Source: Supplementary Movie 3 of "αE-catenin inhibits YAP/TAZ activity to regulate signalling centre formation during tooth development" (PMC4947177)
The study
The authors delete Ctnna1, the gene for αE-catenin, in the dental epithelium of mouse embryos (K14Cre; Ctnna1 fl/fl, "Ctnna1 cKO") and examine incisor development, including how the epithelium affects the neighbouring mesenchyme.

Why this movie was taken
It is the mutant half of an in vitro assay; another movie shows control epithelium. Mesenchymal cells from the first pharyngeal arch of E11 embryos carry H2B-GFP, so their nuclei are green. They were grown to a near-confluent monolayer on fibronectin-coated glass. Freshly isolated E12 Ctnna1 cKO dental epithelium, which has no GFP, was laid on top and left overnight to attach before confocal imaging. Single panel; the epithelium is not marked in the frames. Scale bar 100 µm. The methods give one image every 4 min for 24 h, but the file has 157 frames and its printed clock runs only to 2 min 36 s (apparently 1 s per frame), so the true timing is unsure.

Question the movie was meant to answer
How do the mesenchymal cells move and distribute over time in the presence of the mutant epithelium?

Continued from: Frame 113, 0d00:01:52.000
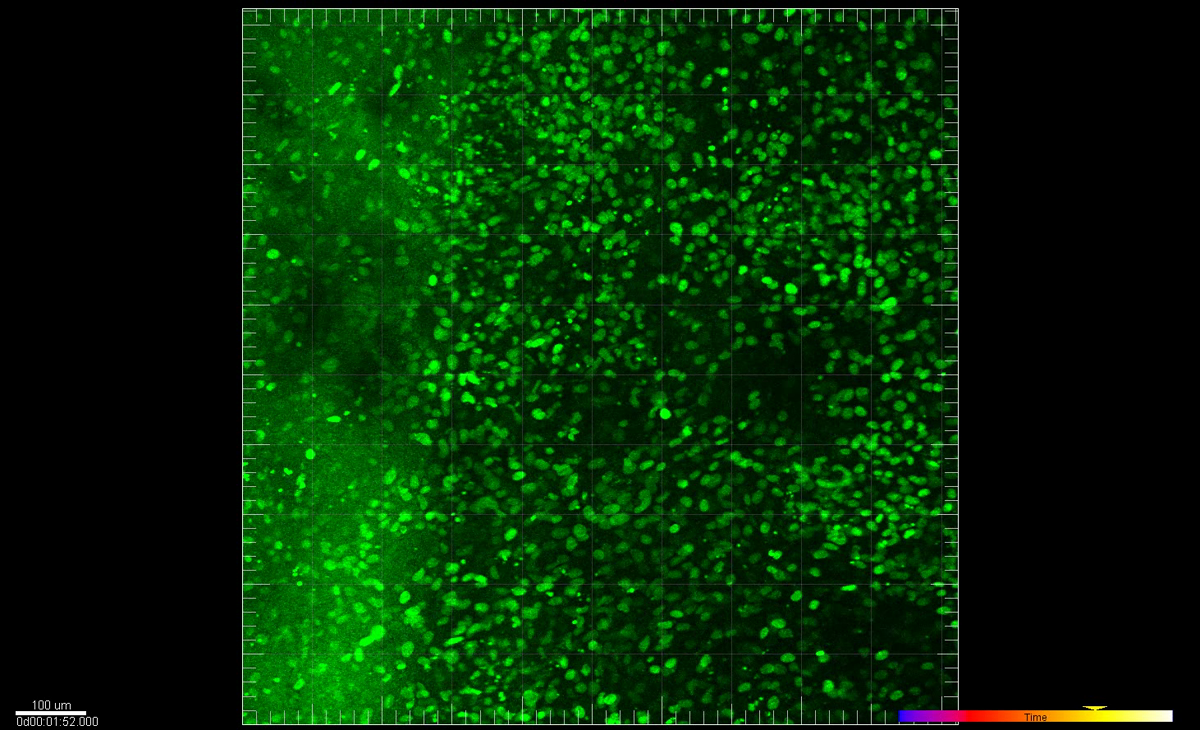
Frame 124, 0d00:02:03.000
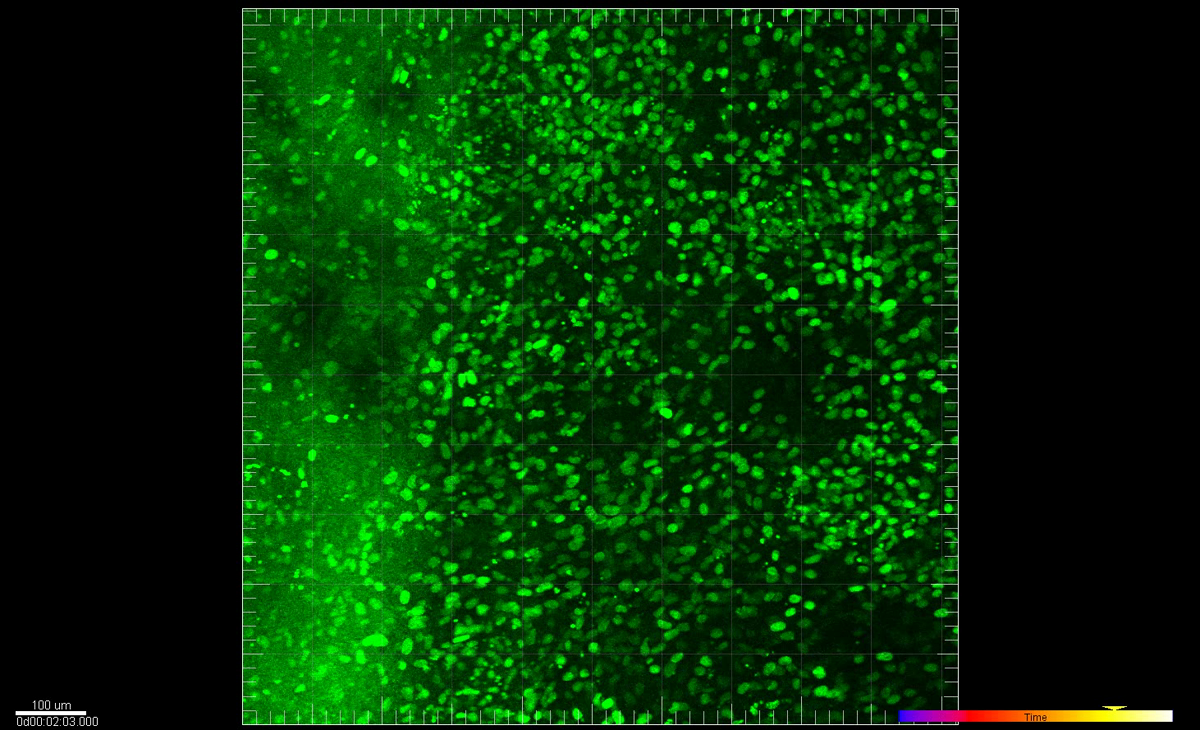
The mesenchymal cells keep remodelling their local contacts without recruiting others. In the lower oblique chain, nuclei that had spread into an irregular group seem to line up again in a narrower file, partly through small turns, while the cells around them hardly shift. This part of the chain has now ordered and loosened more than once, which suggests fluctuating tension among neighbours rather than progressive condensation, although nuclei at different depths could mimic some of it.

The two touching nuclei near the chain's base stay together and swing gradually from an oblique line to one nearly perpendicular to the hazy margin. Their cells are probably being turned by shared pulling, though overlap in depth remains possible. Most other bright nuclei, in the haze and in the sheet, move less than a nuclear length without a common heading.

The sparse areas neither fill nor widen. About 8.2 h in, if frames are 4 min apart, cells remain active locally, but no collective response to the mutant epithelium is visible.

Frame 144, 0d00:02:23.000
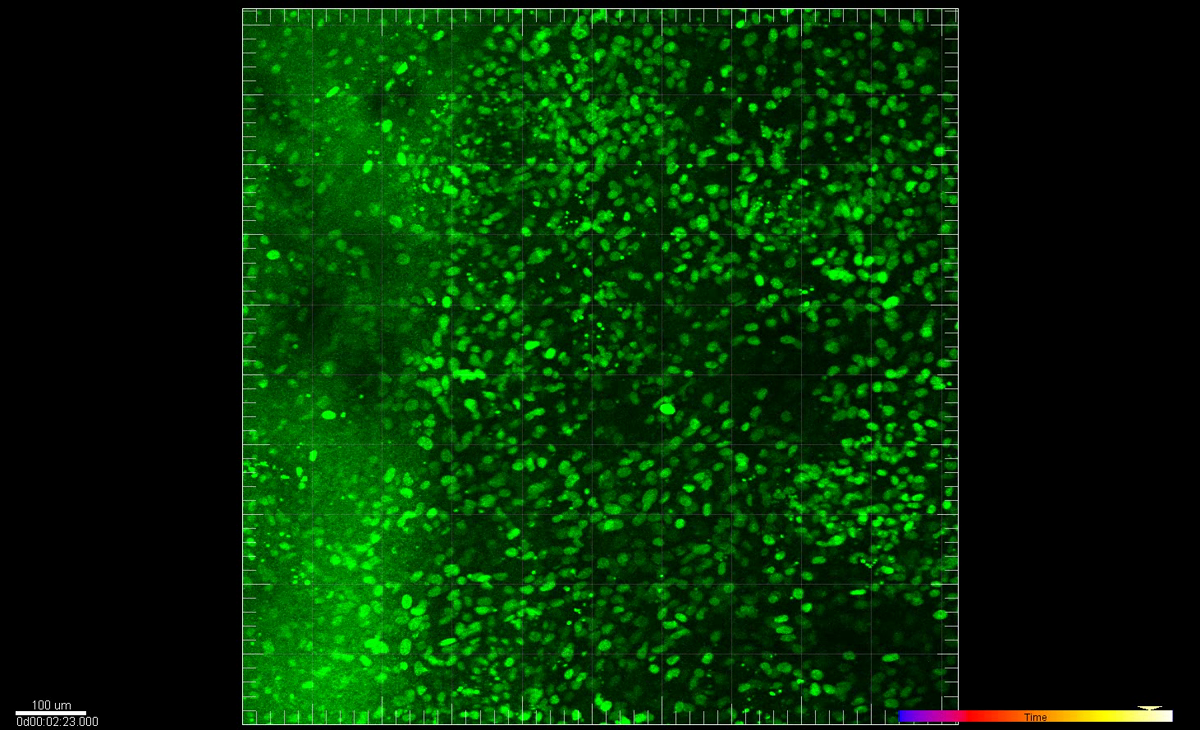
The mesenchymal cells still make and break small alignments without building a condensation. Beside the hazy margin, level with the gap between its two brighter parts, a few bright nuclei that stood upright side by side are replaced fairly abruptly by a short row lying roughly perpendicular to the margin, which then persists to the end of the interval. Neighbouring nuclei shift little, so the cells probably pivoted on shared contacts or matrix, although overlap at different depths could make the row look more continuous. A curved file of nuclei in the mid-sheet meanwhile dissolves, and the lower oblique chain broadens again, so its latest ordering did not hold.

Cells also appear to be dying. Just outside the haze, a small bright body becomes ragged and breaks into several specks within about five frames, which fits apoptotic fragmentation, and similar specks become more noticeable in other parts of the sheet. Nothing in the film ties these deaths to the mutant epithelium.

The mid-sheet sparse area stays open. About 9.5 h in, if frames are 4 min apart, movement remains local and no collective response is visible.

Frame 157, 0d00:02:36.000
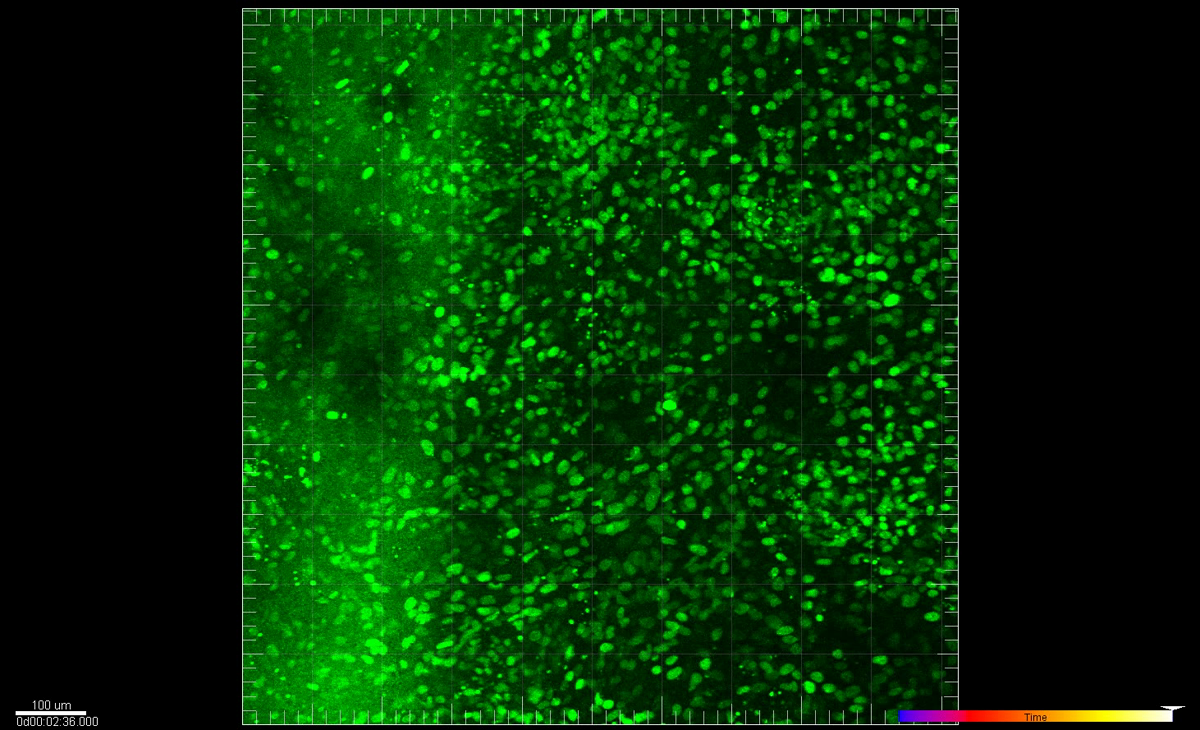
The mesenchymal cells end the movie as they spent it, trading neighbours locally without forming a condensation. The short row beside the hazy margin buckles into a zigzag without getting shorter, while farther along, several nuclei within the haze align gradually into a bent file. Neither draws in surrounding cells. A single large, bright nucleus in open space barely shifts, and the mid-sheet sparse area remains open.

In the dense patch far from the margin, a textured nucleus appears to break into a tight group of small, bright, round bodies over a few frames, and these then scatter among the nuclei around them. They are probably apoptotic fragments, so the conspicuous speckled patch at the end marks cell death rather than recruitment, although small nuclei coming into focus could add to it.

The film covers about 10.4 h at 4 min per frame, longer if it spans the stated 24 h. The cells crawl, divide and pull on one another, yet they finish slightly more evenly spread than they began, so the mutant epithelium probably supplies weak or poorly organised attractive cues. A response completed overnight or an explant outside the field could look the same.

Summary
Dental epithelium normally signals to the mesenchyme beneath it, and in other work FGF8 can gather those cells into a condensation. Here H2B-GFP mesenchyme reports whether epithelium lacking αE-catenin still does so. At 0:00 the cells already form uneven dense patches separated by sparse areas, possibly shaped by the overnight contact. Most then jostle locally: a typical nucleus moves about 10 µm in 40 frames, with neighbours only weakly sharing a heading. Beside the hazy margin, about ten nuclei pack into a knot by 0:35 but loosen by 0:55, and the same chain orders and broadens again up to 2:23. By 1:13 one cell crosses almost 90 µm of open space, then drifts part of the way back by 1:33. Throughout, cells divide, and from about 1:38 some nuclear bodies break into fragments, probably by apoptosis. The sheet meanwhile stretches slowly along the margin, by roughly 5% over the film and fastest in the first third. The far sparse corner gains nuclei, the mid-sheet gap stays open, and no broad condensation forms. At 4 min per frame this covers about 10.4 h, though the timing is uncertain.

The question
The movie answers this partly. The mesenchymal cells move locally and finish slightly more evenly spread than they began, with no sustained stream toward one site. The knot at 0:35 is the nearest thing to gathering, and it does not last. Compared in the same way, cells beside control epithelium move at least as far (about 12 µm in 40 frames), and that sheet shortens slightly along the same axis where the mutant sheet lengthens. The direction fits weaker gathering by the mutant epithelium, and reduced motility does not explain it. But this is one field of each, and no compact condensation builds up in the control field by nuclear counts either, so their absence here is weak evidence. The epithelium is unmarked and the overnight response unseen. Replicates with labelled epithelium are needed before the difference can be attributed to loss of αE-catenin.

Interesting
1. The mutant sheet spreads along the margin: cells 1 mm apart separate by about 13 µm in the first 25 frames and about 4 µm in the last 25. The control sheet shows a small change of opposite sign, so a shared scanning error is unlikely. The cause could be released tension, cell spreading or local stretching of the culture. Confidence is high for the movement and low for its link to αE-catenin. Laser cuts and replicate cultures would test tension.

2. Mesenchymal cells divide repeatedly, with at least 16 clear divisions from plate to separated daughters, while other nuclear bodies break into fragments (about 1:38 to 1:46, 2:06 to 2:11 and 2:22 to 2:30). The culture is proliferating and losing cells at the same time. Confidence is high for division and moderate for apoptosis. Divisions are also plentiful with control epithelium, so no difference in growth can be claimed. A live caspase-3/7 reporter would test death.

3. The chain beside the haze repeatedly packs and loosens (0:35, 0:55, 1:37, 1:52, 2:03). Cells may gather transiently but lack a signal that stabilises contacts. Confidence is moderate for the rearrangement and low for the cause. Three-dimensional tracking, myosin inhibition and FGF8 beads could separate pulling, depth and missing cues. The haze itself widens, but it rises and falls at the same frames in the control film, so it reports shared imaging or chamber conditions and not spreading epithelium.

